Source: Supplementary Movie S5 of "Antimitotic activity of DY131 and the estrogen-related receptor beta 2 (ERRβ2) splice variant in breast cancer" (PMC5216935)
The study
The authors treat human breast cancer cell lines with DY131, a synthetic agonist of the orphan nuclear receptors ERRβ and ERRγ, and test its effects on growth, survival and the cell cycle.

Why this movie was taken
To watch chromosomes in living cells under the drug. MCF7 cells stably express the histone H2B-GFP (green, labels chromatin). They were held in 100 nM nocodazole, a microtubule inhibitor, for 18-22 h, washed, and put into medium with 10 µM DY131. Companion movies use DMSO, 5 µM DY131, flavopiridol or paclitaxel. Spinning disk confocal, 20X objective, stacks of 10 planes 1 µm apart. One image panel, with a clock at right running from 0 to about 4 h 39 min; 42 frames, so about 7 min apart if evenly spaced. White arrows mark cells of interest. Scale bar lower left; its value is not clearly readable.

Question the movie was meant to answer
What do the chromatin and the marked cells do over time after release into the drug?

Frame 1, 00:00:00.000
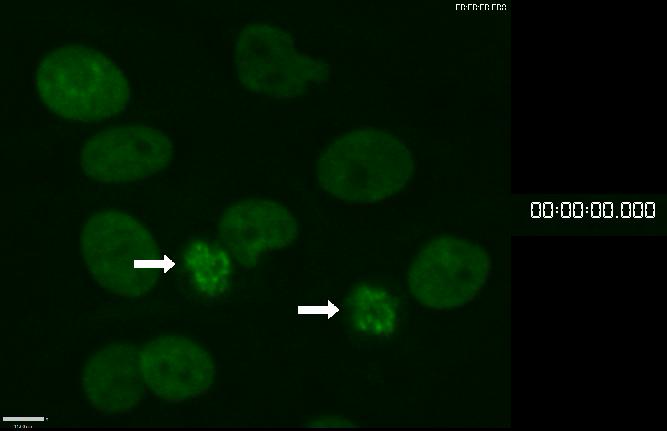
The two arrowed MCF7 cells are arrested in a prometaphase-like state: H2B-GFP marks their chromatin as compact, bright clumps of condensed chromosomes, with no metaphase plate and no separated sister sets. That is what nocodazole should leave behind. Without microtubules, kinetochores stay unattached, and the spindle assembly checkpoint keeps the anaphase-promoting complex from destroying cyclin B and securin, so the cell holds its chromosomes condensed and its sisters joined.

The neighbouring cells are in interphase. Their H2B-GFP is dimmer because decondensed chromatin fills large nuclei, with dark gaps that are probably nucleoli. A few nuclei are indented or lobed, perhaps from earlier faulty mitoses, though one frame cannot show that.

Nocodazole binds reversibly. In other cells, washout lets microtubules regrow within minutes; a bipolar spindle then forms, chromosomes align, the checkpoint is satisfied, and anaphase usually follows within an hour or two. Here the washout medium contains DY131, if the file match is right, so the movie tests whether the arrested cells can still build a working spindle and divide. They could instead stay arrested, slip out of mitosis undivided, or die. H2B-GFP reports the chromosomes only; spindle and receptor activity must be inferred.

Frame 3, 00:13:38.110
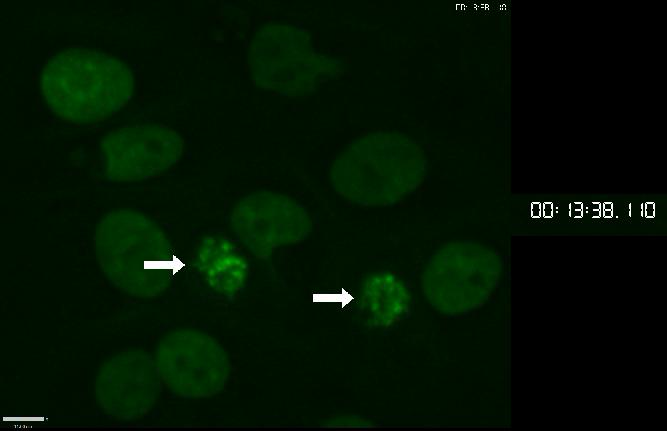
Both arrowed cells are still in mitosis nearly 14 minutes after the movie began, but their chromosomes are being rearranged. In the right-hand cell, the H2B-GFP-labelled chromosomes opened into a ring around a chromatin-poor centre by about 7 minutes, but by 14 minutes chromatin has already moved part-way across that centre. In the left-hand cell, the mass has loosened and a brighter band crosses it, with other chromosomes scattered on either side. Neither cell has a clean metaphase plate or separated sister sets.

Regrowing microtubules probably drive this. In other cells, a young spindle can push chromosome arms outward and leave a ring around itself, while a monopolar spindle can give a similar rosette, so the ring does not prove bipolarity. Rotation of the mass or a focal shift could also contribute. Continued condensation suggests that Cdk1–cyclin B remains active, as expected if some kinetochores are still unattached.

The neighbouring cells stay in interphase; one nucleus now looks notched, but focus could explain that.

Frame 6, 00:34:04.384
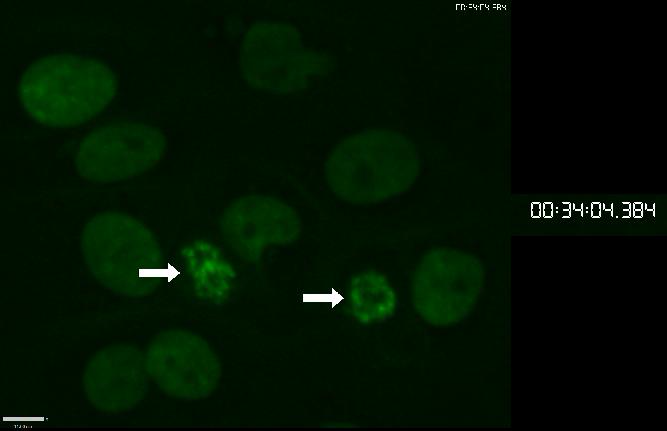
Neither arrowed MCF7 cell has progressed to anaphase by 34 minutes, and their chromosomes keep shifting without settling onto a plate. In the right-hand cell, the chromatin-poor centre became less distinct at about 20 to 27 minutes, then reappeared as a clearer, tighter ring. In the left-hand cell, the bright band persisted to about 27 minutes, but the chromosomes now form a longer, irregular mass with open gaps, so the band was not a stable metaphase plate.

The chromosomes are probably being moved by regrown microtubules that have not yet attached all the kinetochores correctly. The ring fits either chromosomes around a young spindle or a plate seen end-on, and turning of the mass could make it come and go. Sustained condensation again suggests that the checkpoint is still active. This delay alone does not implicate DY131, since recovery from nocodazole can take this long.

The notch in the neighbouring interphase nucleus vanished by 20 minutes, so it was not a lasting lobe.

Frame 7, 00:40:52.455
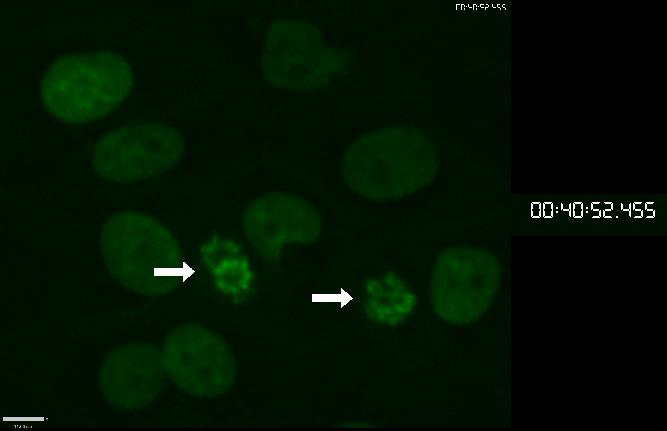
Both arrowed MCF7 cells remain in mitosis at nearly 41 minutes, with chromosomes still moving but no anaphase. In the left-hand cell, the open gaps seen at 34 minutes have resolved into two adjoining rings of H2B-GFP-labelled chromosomes sharing a bright border, the lower one sharper. Chromosomes may be gathered around two or more microtubule-organising centres, as in the disordered or multipolar spindles that other cells can form after long nocodazole arrest. The two rings are not separated sister sets, since chromatin still joins them. Without labelled microtubules or poles, this spindle geometry is a guess.

In the right-hand cell, the ring becomes uneven and lobed along one side but keeps its chromatin-poor centre, so this arrangement has held since 34 minutes. Something at the centre, probably the spindle itself, keeps the chromosomes out. Neither cell has a metaphase plate, and condensation persists, which fits a checkpoint still held on by faulty attachments.

The interphase neighbours show no mitotic entry; their common shift is field drift rather than migration.

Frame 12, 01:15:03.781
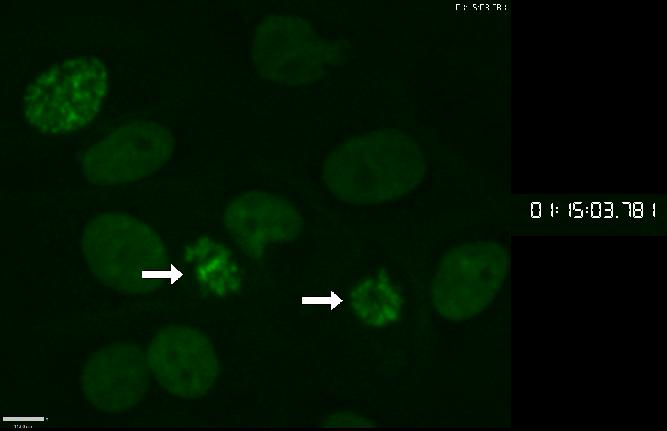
An unmarked neighbour, the cell with the brightest interphase nucleus, is entering mitosis. Its H2B-GFP chromatin grew grainier from about 55 minutes, then by 75 minutes resolved sharply into bright clumps spread through a nucleus that keeps its size and smooth oval outline. This fits late prophase, with rising Cdk1–cyclin B activity and condensin compacting chromosomes before the nuclear envelope breaks down; apoptotic chromatin would more likely collapse and shrink. The mottling already faint at 41 minutes suggests this cell was then in G2 or earliest prophase. The drug medium therefore does not block mitotic entry in this cell, which must now build a spindle there without a preceding mitotic arrest.

Both arrowed cells remain condensed, without anaphase. In the left-hand cell, a bright band has crossed the mass in every frame since 48 minutes, but many chromosomes stay off it, perhaps because the spindle is multipolar or attachments are faulty. The right-hand cell has kept its open ring throughout, now with chromatin protruding from one edge.

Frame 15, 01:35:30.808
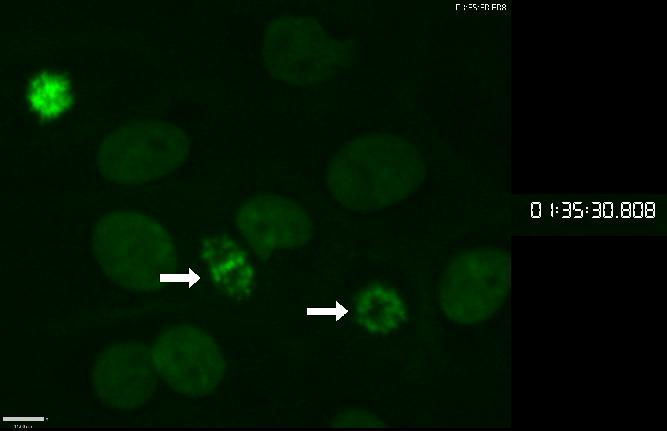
The unmarked neighbour has gone from prophase into prometaphase, which supports the earlier reading of its grainy nucleus as mitotic entry. Its smooth nuclear outline became angular by about 82 minutes, and by 89 minutes its chromosomes had gathered into a small, bright cluster with arms projecting from the edge. The nuclear envelope therefore probably broke down at about 82 to 89 minutes. The projected area of its chromatin falls to a little over a third while its total H2B-GFP signal changes little, so the brightening is the same chromatin packed into less space. The frayed arms and lack of fragments argue against apoptosis. At 95 minutes the cluster is rounder, without a clear plate. Microtubules probably helped gather the chromosomes, but actin-driven contraction can also compact them, so this does not prove a working spindle.

Both arrowed cells remain condensed, without anaphase. In the left-hand cell, the central band sharpened at about 89 minutes and is still clear at 95, though more beaded, with chromosomes on either side. The right-hand cell lost its chromatin protrusion by 82 minutes and now has its most open ring so far, so its arrangement is steadier but still unresolved.

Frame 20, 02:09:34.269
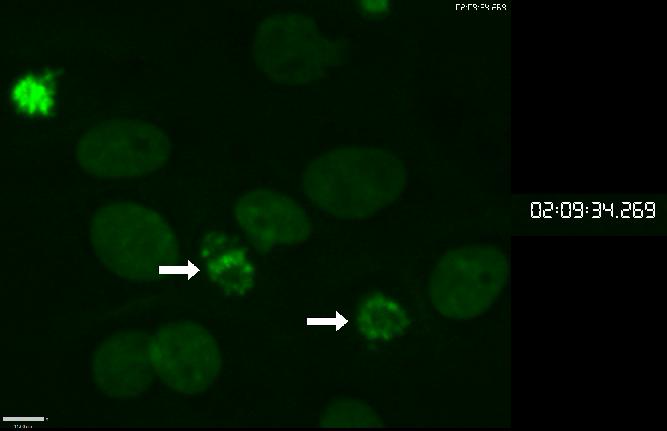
The unmarked neighbour is still in prometaphase some 40 to 47 minutes after its nuclear envelope probably broke down. Its chromosomes stay in a tight, bright cluster with no clear plate, and by about 129 minutes a tuft of chromatin sticks out from one side. These may be chromosomes not yet drawn to the spindle equator. Many cultured cells align theirs within about half an hour, so this cell may also be struggling to attach its chromosomes, though it was not arrested beforehand. DY131, residual nocodazole or imaging stress could contribute, and a plate seen end-on could be missed.

Neither arrowed cell enters anaphase. The left-hand cell keeps its bright band, which by 129 minutes borders a clear ring, so the two-ring arrangement partly returns. The right-hand cell's ring, wide open at 95 minutes, partly fills with chromatin from 102 minutes and stays dimmer-centred rather than open, so its steady spell is over. Both probably still have moving spindle microtubules but an unsatisfied checkpoint.

A small H2B-positive body, probably a floating cell or fragment, drifts past too quickly to be an attached cell.

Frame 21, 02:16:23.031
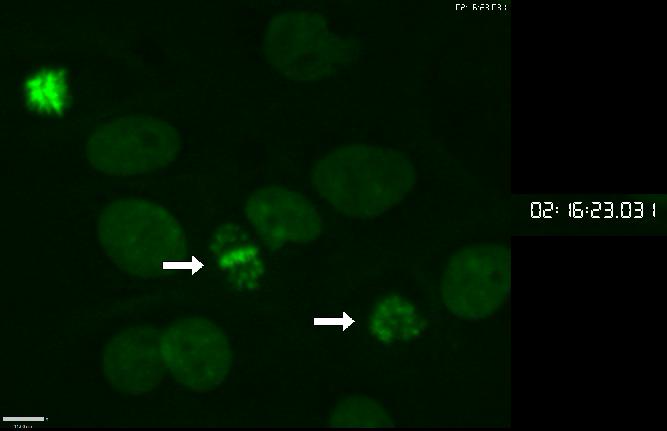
The left arrowed MCF7 cell has gathered more of its chromosomes into one straight, compact band, and the clear ring beside it has filled in. Groups of chromosomes remain on both sides, so this is at best a partial metaphase plate, not anaphase. Two flanking groups fit a roughly bipolar spindle with chromosomes stranded near its poles, though a multipolar spindle or a turn bringing the band edge-on could look similar. The band has sharpened and blurred before, at about 89 and 116 minutes, but it has not been lost since 48 minutes and now stands out from the flanking chromosomes about as strongly as at any time so far. Even a few unattached kinetochores can sustain the checkpoint.

The right-hand cell has lost the outline of its ring, and its chromosomes form scattered clumps across a rounded mass, still without a plate.

In the unmarked neighbour, the chromatin tuft is no longer visible. Its chromosomes may have been pulled into the main cluster, or may have rotated out of view. The cluster is now squarer, with darker clefts, but remains unaligned roughly 50 minutes after probable envelope breakdown.

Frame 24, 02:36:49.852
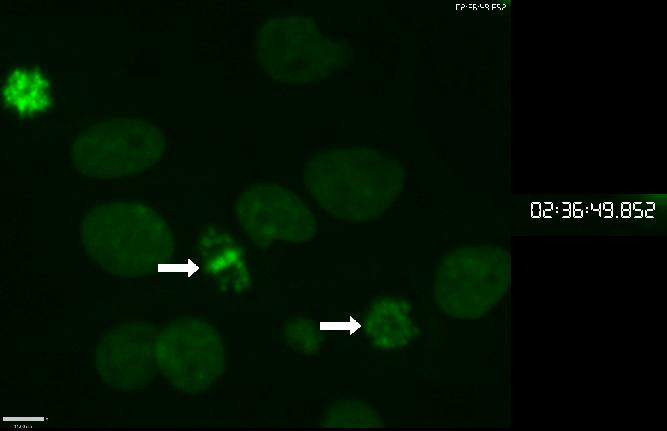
The left arrowed MCF7 cell is holding and slowly enriching a partial metaphase plate but cannot complete it. Its band of chromosomes shortens at 02:23, is straight and sharp again at 02:30, and persists at nearly 02:37, standing out from the rest of the chromatin more strongly than an hour earlier. Many chromosomes still lie on either side in two groups. This fits a spindle that holds some chromosomes at its equator while others remain near the poles, probably enough to keep the checkpoint on; other cells with chromosomes stuck at their poles, for example after CENP-E inhibition, can stay in mitosis for hours (PMC3149067). A multipolar spindle is still possible.

The right-hand cell re-forms a ragged ring by 02:30, without a plate.

In the unmarked neighbour, chromatin protrudes again at 02:23, so the earlier tuft's disappearance did not mark lasting congression. The cluster then opens into a rosette with dark gaps, still in prometaphase roughly 70 minutes after probable envelope breakdown. The rosette could be chromosomes around a monopolar spindle or a ring seen end-on. No cell enters anaphase.

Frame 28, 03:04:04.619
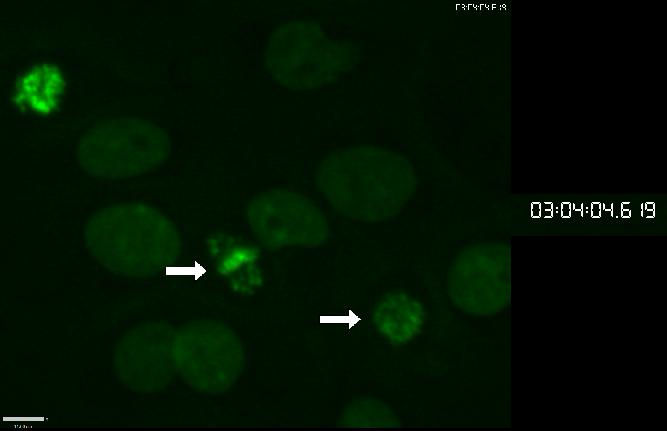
All three mitotic MCF7 cells remain blocked before anaphase at just over three hours, so movement of their chromosomes still does not lead to segregation. In the left arrowed cell, the partial plate blurs at about 02:50, re-forms by 02:57, and is thicker and brighter by 03:04. The plate holds a modestly larger share of the cell's chromatin than it did in the first hour and a half, so some chromosomes have probably been congressing. A group still persists on each side, which fits chromosomes stranded near spindle poles, enough to sustain the checkpoint.

The right-hand cell's chromosomes go from a ragged, spiky mass to a ring at 02:50, then to a rounder ball of about the same size by 03:04. The ring may have turned or filled; without shrinkage or smooth, fragmented chromatin, apoptosis is not indicated.

The unmarked neighbour opens into a ring-like rosette at 02:50, then becomes cleft again, and its cluster now spreads over slightly more area than at two hours. Roughly 95 to 100 minutes after probable envelope breakdown, it still shows no plate, which strengthens the case that cells entering mitosis in this medium are also delayed, though the cause remains unproven.

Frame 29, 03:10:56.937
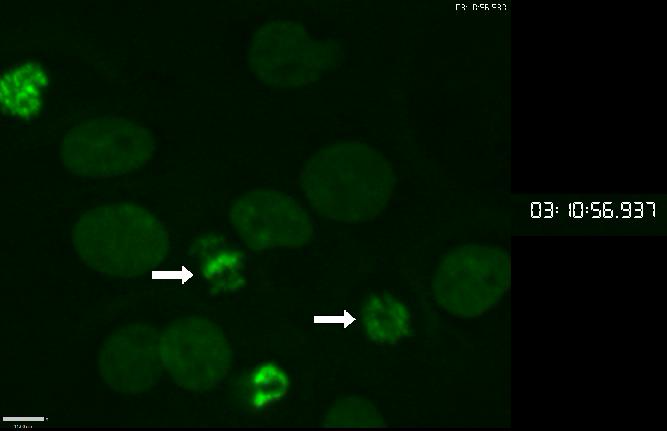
All three tracked MCF7 cells stay in mitosis without anaphase, and their chromosomes are still being moved about. In the left arrowed cell, the thick partial plate of 03:04 has become an uneven band bordering a dark gap, yet it holds at least as much of the cell's chromatin as before. The flanking group nearer the interphase nuclei is more diffuse, perhaps partly out of focus. The plate's outline therefore fluctuates without the plate being lost, which fits unstable attachments or a turning spindle. The right-hand cell goes from a round ball back to a frayed ring with a chromatin-poor centre. That reversal favours moving or rotating mitotic chromosomes over the onset of death.

The unmarked neighbour remains a cleft cluster about 102 to 109 minutes after probable envelope breakdown, though the field edge now cuts it.

A bright, horseshoe-shaped H2B-GFP body appears where no nucleus lay before, so it probably drifted in as a loosely attached or detached cell. Its chromatin could be mitotic or dying; one frame cannot decide.

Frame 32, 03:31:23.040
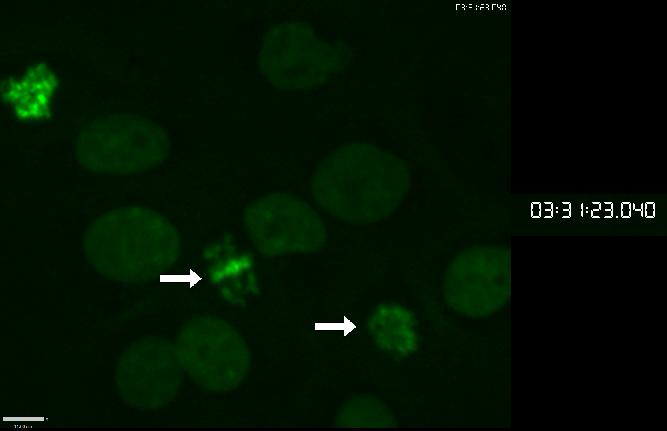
The left arrowed MCF7 cell now has its strongest partial metaphase plate so far, yet it still cannot bring all its chromosomes to it. The uneven band of 03:10 is straight and sharp by 03:17 and persists to 03:31, holding a clearly larger share of the chromatin than in the first hour, while the chromosome groups left on both sides look sparser and dimmer. Slow congression onto a roughly bipolar spindle is the best fit, with the remaining chromosomes stranded toward its poles and probably keeping the checkpoint on. This is not anaphase, because the band stays whole rather than splitting into two sets, and the flanking groups reach no farther from the plate than before, so there is no sign of spindle lengthening. Cohesion fatigue, which scatters chromatids off the plate in other long-arrested cells (PMC3149067), is not indicated while the plate is gaining.

The right-hand cell's ring closes into an uneven clump by 03:31, and its mass starts to lengthen. The unmarked neighbour's cluster becomes angular, still without a plate, some 122 to 129 minutes after probable envelope breakdown.

The horseshoe-shaped body is gone by 03:17, supporting a floating cell; its fate remains unknown.

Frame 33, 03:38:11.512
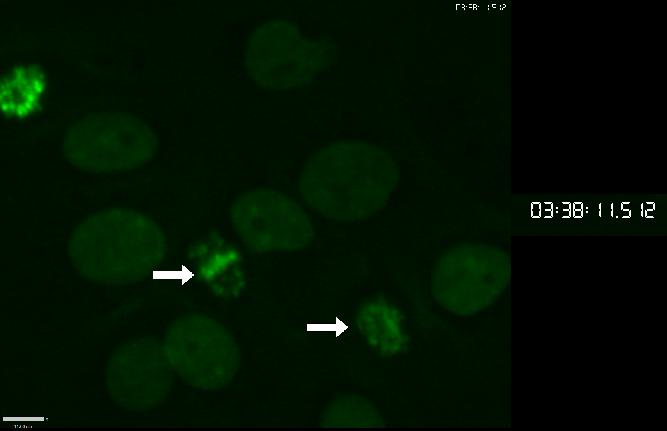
All three tracked MCF7 cells remain in mitosis without anaphase at 03:38, but the unmarked neighbour has rearranged most. Its angular cluster has opened into a rounder ring of condensed chromosomes about a chromatin-poor centre, some 129 to 136 minutes after probable envelope breakdown. This could be chromosomes around a monopolar spindle or a ring seen end-on. It resembles the rosettes at 02:37 and 02:50, so the cell seems to be revisiting the same arrangements rather than advancing, probably with its checkpoint still on.

The left arrowed cell keeps its partial plate, now slightly thicker. The group farther from the plate's upper side curves into a loop around a dark gap, partly recalling the earlier two-ring layout. The flanking groups reach about as far as at 03:31, so the spindle shows no sign of elongating.

The right-hand cell's clump loosens into a longer, frayed mass with gaps, still without a plate. Its chromatin stays textured and unfragmented, so apoptosis is not evident.

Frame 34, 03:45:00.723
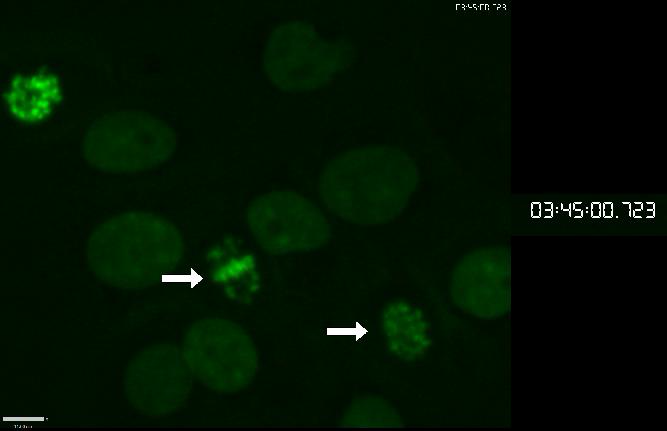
All three tracked MCF7 cells are still in mitosis without anaphase at 03:45, and none has completed a metaphase plate. In the left arrowed cell, the partial plate persists as one unsplit band with a chromosome group on each side and has stopped gaining chromatin. The lower group still curves around a dark gap, so this layout has held since 03:38. Stable flanking groups fit chromosomes stranded near spindle poles, probably enough to keep the checkpoint on.

The right-hand cell's frayed mass becomes a more even oval of separate clumps, with no plate or clear ring. The chromosomes are probably dispersed around a poorly organised spindle, though a turn of the mass could look similar.

The unmarked neighbour, again wholly in the field, keeps its rounded cluster, but chromatin now partly crosses the central gap and a small tuft projects from its edge. It remains unaligned about 136 to 143 minutes after probable envelope breakdown. The interphase neighbours show no new mitotic entry.

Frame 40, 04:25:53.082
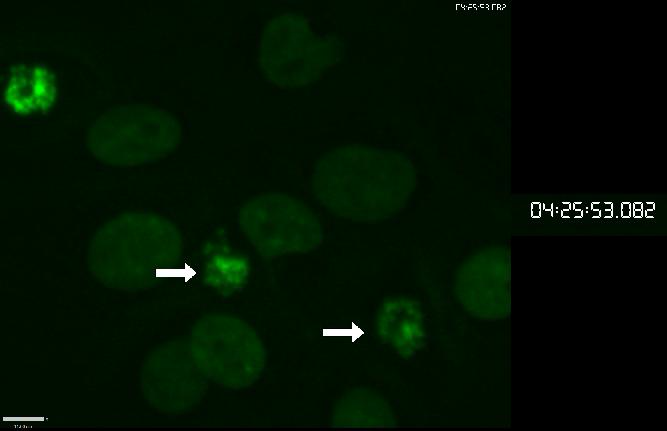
The unmarked MCF7 neighbour forms its first clear plate-like band but cannot hold it. Bright chromatin gathers to one side of its cluster at 03:58, becomes a straight bar by 04:05, then loses its straight edge by 04:19. By 04:26 the cell is back to a ring with one thick side, about 177 to 184 minutes after probable envelope breakdown. Because most other chromosomes looped off one side of the bar, a lopsided or multipolar spindle is plausible, though a turning ring could look similar.

The left arrowed cell loses its long-held partial plate: the band is strong to 04:12, shorter and thicker at 04:19, and gone by 04:26, leaving a compact clump with scattered chromosomes. It never splits in two, so this is collapse or rotation, not anaphase.

The right-hand cell changes more than before. Its mass lengthens into a ring with a lobe of chromatin hanging from one side by 03:58, and from 04:12 a dense, bright lump builds where the two meet. Some chromosomes are probably gathering between two unequal groups, a layout that recalls the left cell's early two rings. Continued condensation in all three suggests that the checkpoint remains on.

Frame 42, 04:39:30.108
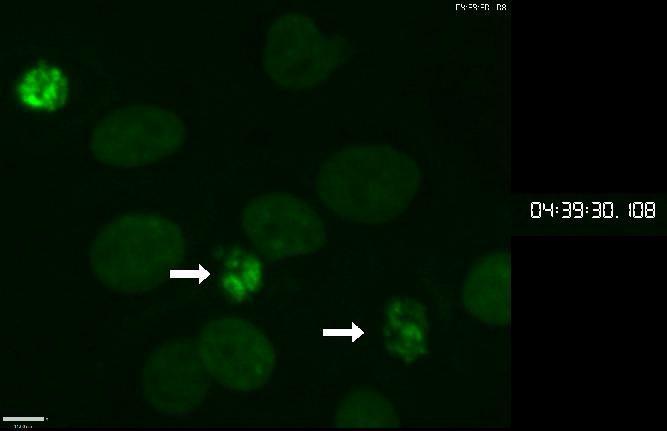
The movie ends with all three tracked MCF7 cells still in mitosis. None has divided, exited mitosis or clearly died by 04:39. In the left arrowed cell, the scattered chromosomes have mostly drawn in, and the compact clump has resolved into several bright, smoother lumps separated by dark clefts. These are probably chromosome groups around a disorganised spindle; early death or the start of slippage could look similar, and one frame cannot decide.

The unmarked neighbour's ring persists at 04:32, then fills into a rounded cluster, still unaligned about 190 to 197 minutes after probable envelope breakdown. The right-hand cell keeps its dense lump of chromatin beside a ring that now looks broken, in the longest mass it has shown.

Across the whole movie, chromosomes keep moving and sometimes form partial plates, so microtubules probably regrew, but attachment stayed too poor to release the checkpoint. In the companion filed as DMSO, a cell already in mitosis reached anaphase by 48 minutes, and another that entered mitosis after washout did so about 48 to 61 minutes after envelope breakdown. The neighbour has taken over three times as long, so neither prior arrest nor washout alone explains its delay. That fits an effect of DY131, but with only a few cells compared and the file match unconfirmed.

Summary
Mitotic cells must attach every chromosome to spindle microtubules before the spindle assembly checkpoint permits anaphase. H2B-GFP shows two arrowed MCF7 cells starting with condensed, unaligned chromosomes, as expected after nocodazole. Their chromosomes rearrange within 14 minutes, probably because microtubules regrow, but keep moving until 04:39 without segregating. The left cell forms two adjoining rings by 00:41, and a band crosses it from 00:48. This band gains chromatin slowly, from roughly a quarter of the cell's total to about two fifths by 03:10–04:12, as a partial metaphase plate with chromosomes stranded on both sides. It shrinks at 04:19 and is gone by 04:26, leaving compact lumps. The right cell holds an open ring from 00:34 to 01:36, then alternates between partly filled rings and clumps; from 03:24 it lengthens, and by 04:12 a dense lump builds between a ring and a side lobe. An unmarked neighbour reaches late prophase by 01:15, and its nuclear envelope probably breaks down at 01:22–01:29. It stays unaligned apart from a brief plate-like bar at about 04:05. All three remain condensed, probably with Cdk1–cyclin B active and the checkpoint unsatisfied. The other neighbours remain in interphase.

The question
This movie answers the descriptive question clearly over its 4 h 39 min: both arrowed cells keep condensed, mobile chromosomes and never enter anaphase. The frames at 00:00, 01:15, 02:37, 03:31 and 04:39 show the sequence, with the left cell's partial plate at 02:37 and 03:31 and its loss by 04:39. The companion filed as DMSO gives the contrast: one mitotic cell segregates its chromosomes by 48 minutes, and another goes from envelope breakdown to anaphase in about 48 to 61 minutes. In the 5 µM DY131 companion the outcome is mixed: one arrowed cell divides only after about 3 hours, while the other holds a partial plate with stranded chromosomes and later breaks into several masses. Together these fit a mitotic block that deepens with DY131, but each movie shows only a few cells. The files listed for the flavopiridol and paclitaxel movies are identical, so matching by file order is not fully safe. Eventual fate is unanswered, because neither cell clearly divides, slips out of mitosis or dies. The mechanism is open: failed alignment suggests faulty attachment, but spindles and checkpoint proteins are unlabelled.

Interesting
1. The neighbour enters mitosis after washout yet remains unaligned for over three hours, more than three times as long as the comparable cell filed as DMSO needs to reach anaphase. The medium may disrupt spindle assembly without prior mitotic arrest. The drug could act through its receptors or directly on the spindle; some other oestrogen-receptor ligands disturb spindles by binding tubulin (PMC6399299). Delay: high confidence; drug as cause: moderate; route: low. Test by adding DY131 to nocodazole-naive cells with labelled tubulin and centrosomes, with and without ERRβ and ERRγ, alongside DMSO.

2. The left cell's plate gains chromatin for over two hours, then collapses, and its chromosomes gather into smoother lumps. Cohesion fatigue would be expected to scatter chromatids off the plate (PMC3149067), whereas here the mass draws in, so spindle collapse, slippage or early death seems likelier; rotation also matters. A cell in the 5 µM companion follows a similar course, and later frames there show several separate, dimmer masses, as in slippage or death. Plate loss: fairly high confidence; mechanism: low. Test with longer imaging of kinetochores, cyclin B and a caspase reporter.

3. The interphase nucleus beside the left cell starts with a deep indentation and a pointed lobe facing that cell; the lobe withdraws and the outline becomes smoother between about 01:15 and 03:00, while the uppermost nucleus stays lobed. Recovering microtubules or changing contact with the mitotic cell could reshape it, but turning or focus might suffice. Shape change: fairly high confidence; cause: low. Test with full z-stacks, labelled lamin and tubulin.

